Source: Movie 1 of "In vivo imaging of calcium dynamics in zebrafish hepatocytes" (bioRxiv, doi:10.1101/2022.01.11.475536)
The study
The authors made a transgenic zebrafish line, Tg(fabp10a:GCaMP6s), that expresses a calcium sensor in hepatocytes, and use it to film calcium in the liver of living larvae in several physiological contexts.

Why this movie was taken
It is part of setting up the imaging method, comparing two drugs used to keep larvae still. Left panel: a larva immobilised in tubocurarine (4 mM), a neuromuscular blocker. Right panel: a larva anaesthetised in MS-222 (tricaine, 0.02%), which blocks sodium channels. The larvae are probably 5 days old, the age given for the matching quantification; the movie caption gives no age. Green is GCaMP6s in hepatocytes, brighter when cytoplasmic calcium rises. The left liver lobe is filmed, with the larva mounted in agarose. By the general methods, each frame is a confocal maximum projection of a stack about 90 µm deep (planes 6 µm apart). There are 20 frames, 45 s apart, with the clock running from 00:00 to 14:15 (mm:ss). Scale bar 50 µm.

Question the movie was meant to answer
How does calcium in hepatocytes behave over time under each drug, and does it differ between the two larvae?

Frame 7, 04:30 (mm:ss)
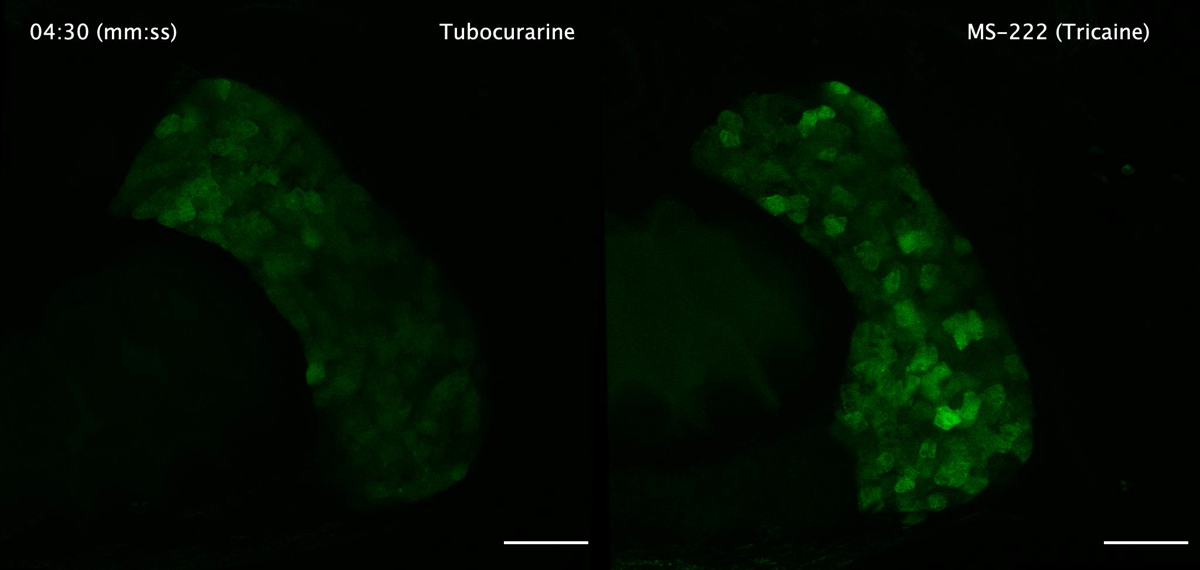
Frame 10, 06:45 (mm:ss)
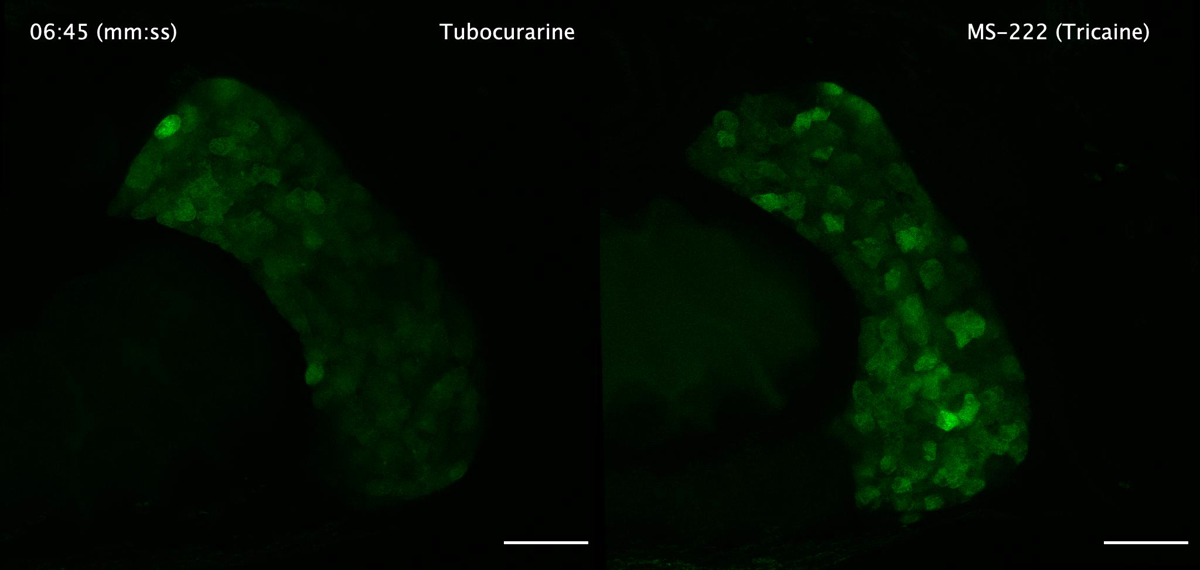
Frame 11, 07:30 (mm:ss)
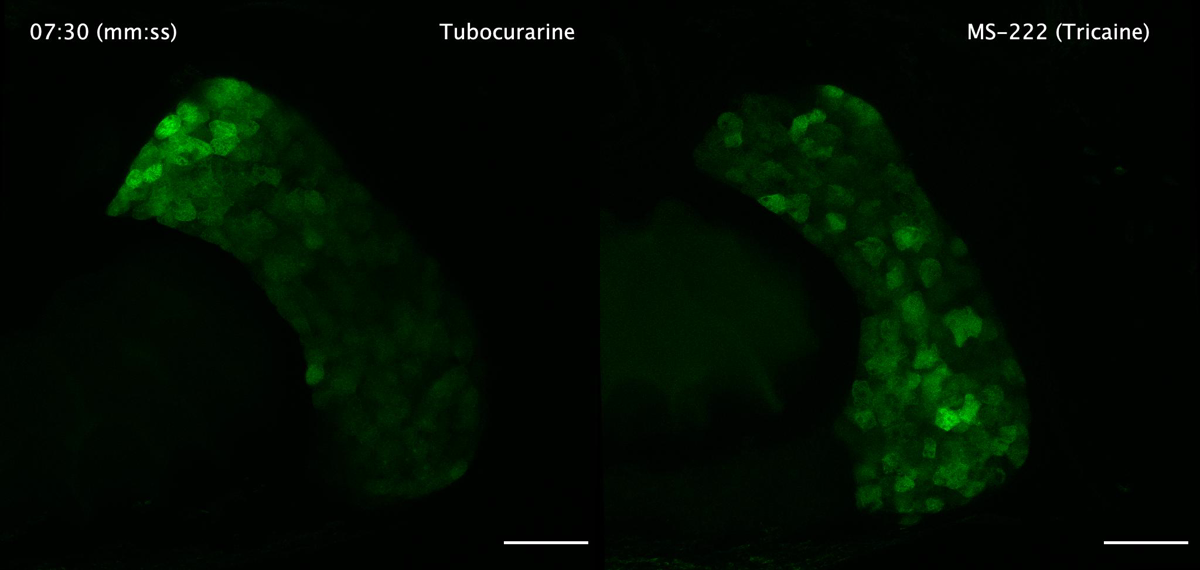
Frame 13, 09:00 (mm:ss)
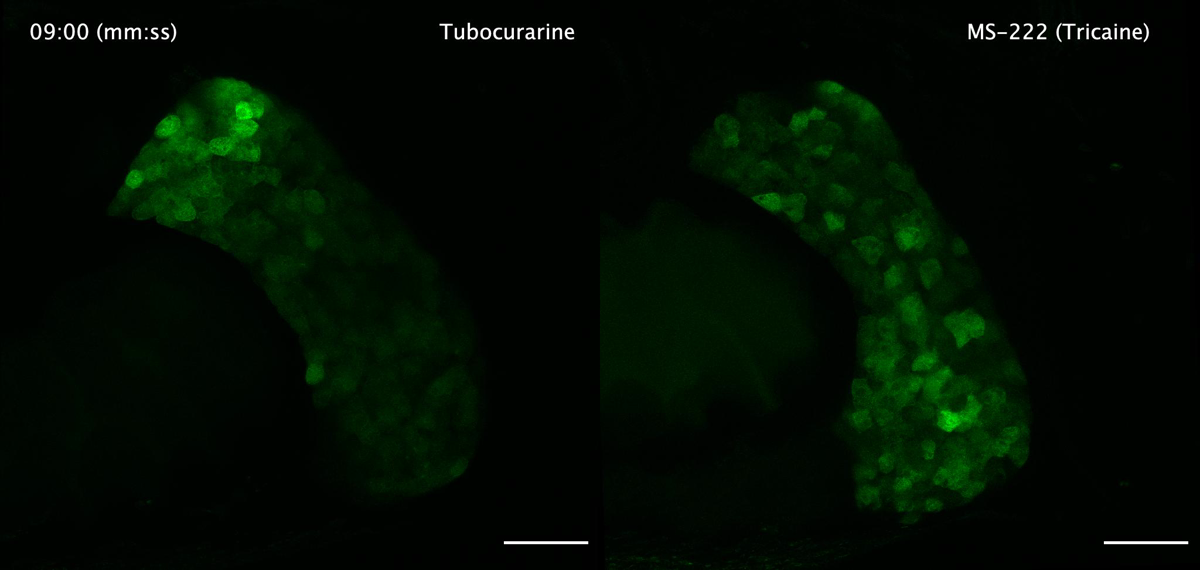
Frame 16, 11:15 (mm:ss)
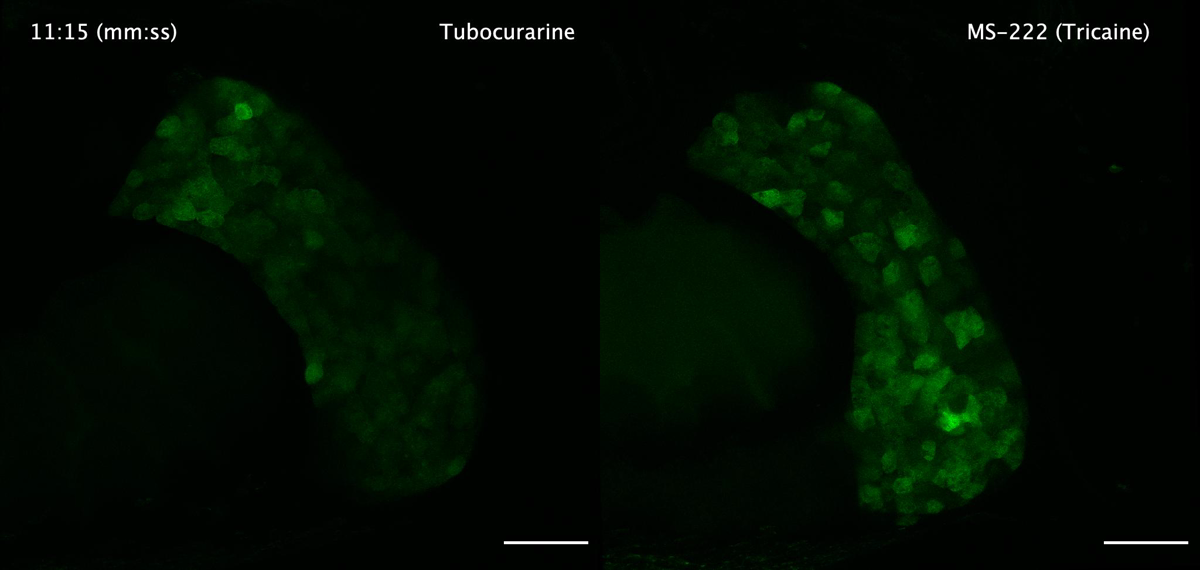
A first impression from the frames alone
The group calcium response stops at an abrupt, nearly fixed border inside continuous liver tissue. Seen: at 08:15 the fully lit group ends along a sharp, fairly straight edge of cells rather than fading with distance. At 09:45 and 10:30 the active area ends near the same line, while hepatocytes just beyond stay dim. Established: in other work, IP3 and calcium pass between hepatocytes through gap junctions, so a relayed wave would be expected to spread or weaken gradually unless coupling or sensitivity changes. Inference: a repeatable border suggests a tissue compartment, such as a sinusoid, a bile canaliculus, a nerve or vessel territory, a gap in coupling, or a zone of receptor expression. A steep local ligand gradient or mounting pressure would also fit.

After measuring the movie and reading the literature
Liver calcium pulse stops at a sharp edge
In one living zebrafish larva, a single three-minute calcium episode lit the upper end of the liver lobe and stopped within about one cell's width along nearly the same line; whether that line is a lasting boundary is untested, and one cell clearly beyond it had been active earlier.

What cannot be shown comes first: no movie here contains two complete episodes, separated by rest, that stop at one line. In Movie 1 the peaks at 08:15 and 09:45 are one lasting episode: at the dip between them, 13 of 13 regions inside the area are still active. The activity at 14:15 is smaller and lies inside the earlier outline, but the movie ends as it rises. Nor can depth, vessels, nerves or coupling be tested in maximum projections of one sensor.

What is seen is a steep edge. In the tubocurarine larva a pulse starts in a tip cell at 06:45, fills the dorsal end of the lobe and is nearly gone by 11:15. At 08:15, 13 of 13 regions inside the outline respond, 2 of 5 within 10 µm outside, and 0 of 54 beyond; the outline comes from the same frame, so this count is partly circular. Independent of that, the same outline still marks a steep fall at 09:45, and strips along the margin without an outline fall from about 2 to 0.24 within some 7 µm. Toward mid-lobe the fall is gentler, about 18 µm. Drift and clipping are too small to explain it.

Within the episode, overlap is 0.75 to 0.89, with shifts of about one cell. At 00:00, three bright cells lie outside the 08:15 edge. Two of them join at 09:45; one, 29 µm out, more than doubled its resting signal at first, is silent at 08:15 and rises only weakly at 09:45. That single cell shows that at least one cell beyond the line can fire. It may have spiked alone.

The fed larva of Movie 4 has a similar steep edge at the ventral tip, with 97% of frame-16 activity inside the frame-8 outline, but its activity also never returns to rest between rises. The paper reports this localization in 10 of 14 fed larvae and asks why. The stable outlines speak for a tissue territory and against my preferred reading.

I slightly favour a threshold response whose reach follows local drive (about 45%), over a territory (about 30%). In fly-disc models stimulus strength sets spread. The cause is untested. New is only a measured edge in one larva. Uniform agonist with labelled vessels, in single planes over several episodes, would decide.

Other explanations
1. A tissue territory (vessel, nerve or receptor zone), about 30%. For: stable outline here and in the fed larva of Movie 4. Against: 1 cell 29 µm beyond the frame-12 edge was active at frame 1; no vessel or nerve label, so untested.
2. Projection: active cells at another depth, about 15%. For: maximum projections only, and refuting it needs single planes, which are not available. Against: quiet cells with visible outlines lie beside lit ones.
3. A permanent coupling gap, about 8%. For: sharpness. Against: nothing direct; frame-1 activity on both sides could be independent spikes, so it is not excluded.
4. Drift, clipping or splicing, about 2%: drift at most 2.2 px, few clipped pixels.
The premise that a relayed wave must fade gradually is weak: a regenerative wave can stop without fading (inference).

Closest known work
Nearest: the source preprint 10.1101/2022.01.11.475536 (opened, no PMC id used): tip-restricted synchronized oscillations in fed 7 dpf larvae. What is left as new: a measured edge of about one cell, at the dorsal end of one larva, probably 5 dpf.
PMC8601605 (opened at passages): fly wing disc; spikes, limited multicellular transients or full waves according to stimulus. Same: limited group response. Differs: tissue; no measured stopping line in the passages read.
PMC6180170 (opened at passages): mouse lobules under vasopressin, waves shaped by zonation and coupling; no fixed stopping line in the passages read.
PMC8662697 (opened at passages): model of liver innervation and calcium waves; no stopping edge in the passages read.
PMC5317010 (opened at passages): fly discs, spikes confined to local domains and waves over large domains.
Gaspers et al. 2019, cited in PMC8662697, was not opened. Searches covered PubMed Central titles and abstracts only.

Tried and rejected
Drift and clipping as causes. Thresholding as the sole source of the edge: rejected by the cross-frame outline and strips. Frames 12 and 14, and the two rises in Movie 4, as separate episodes: rejected, neither returns to rest. Frame 20 as a repeat: incomplete. My earlier claim of two cells outside the edge: narrowed to one, since the nearer joins in frame 14. Movie 2 as an edge test: overlap near chance. Region-median segmentation as a test of frame 1: too coarse.

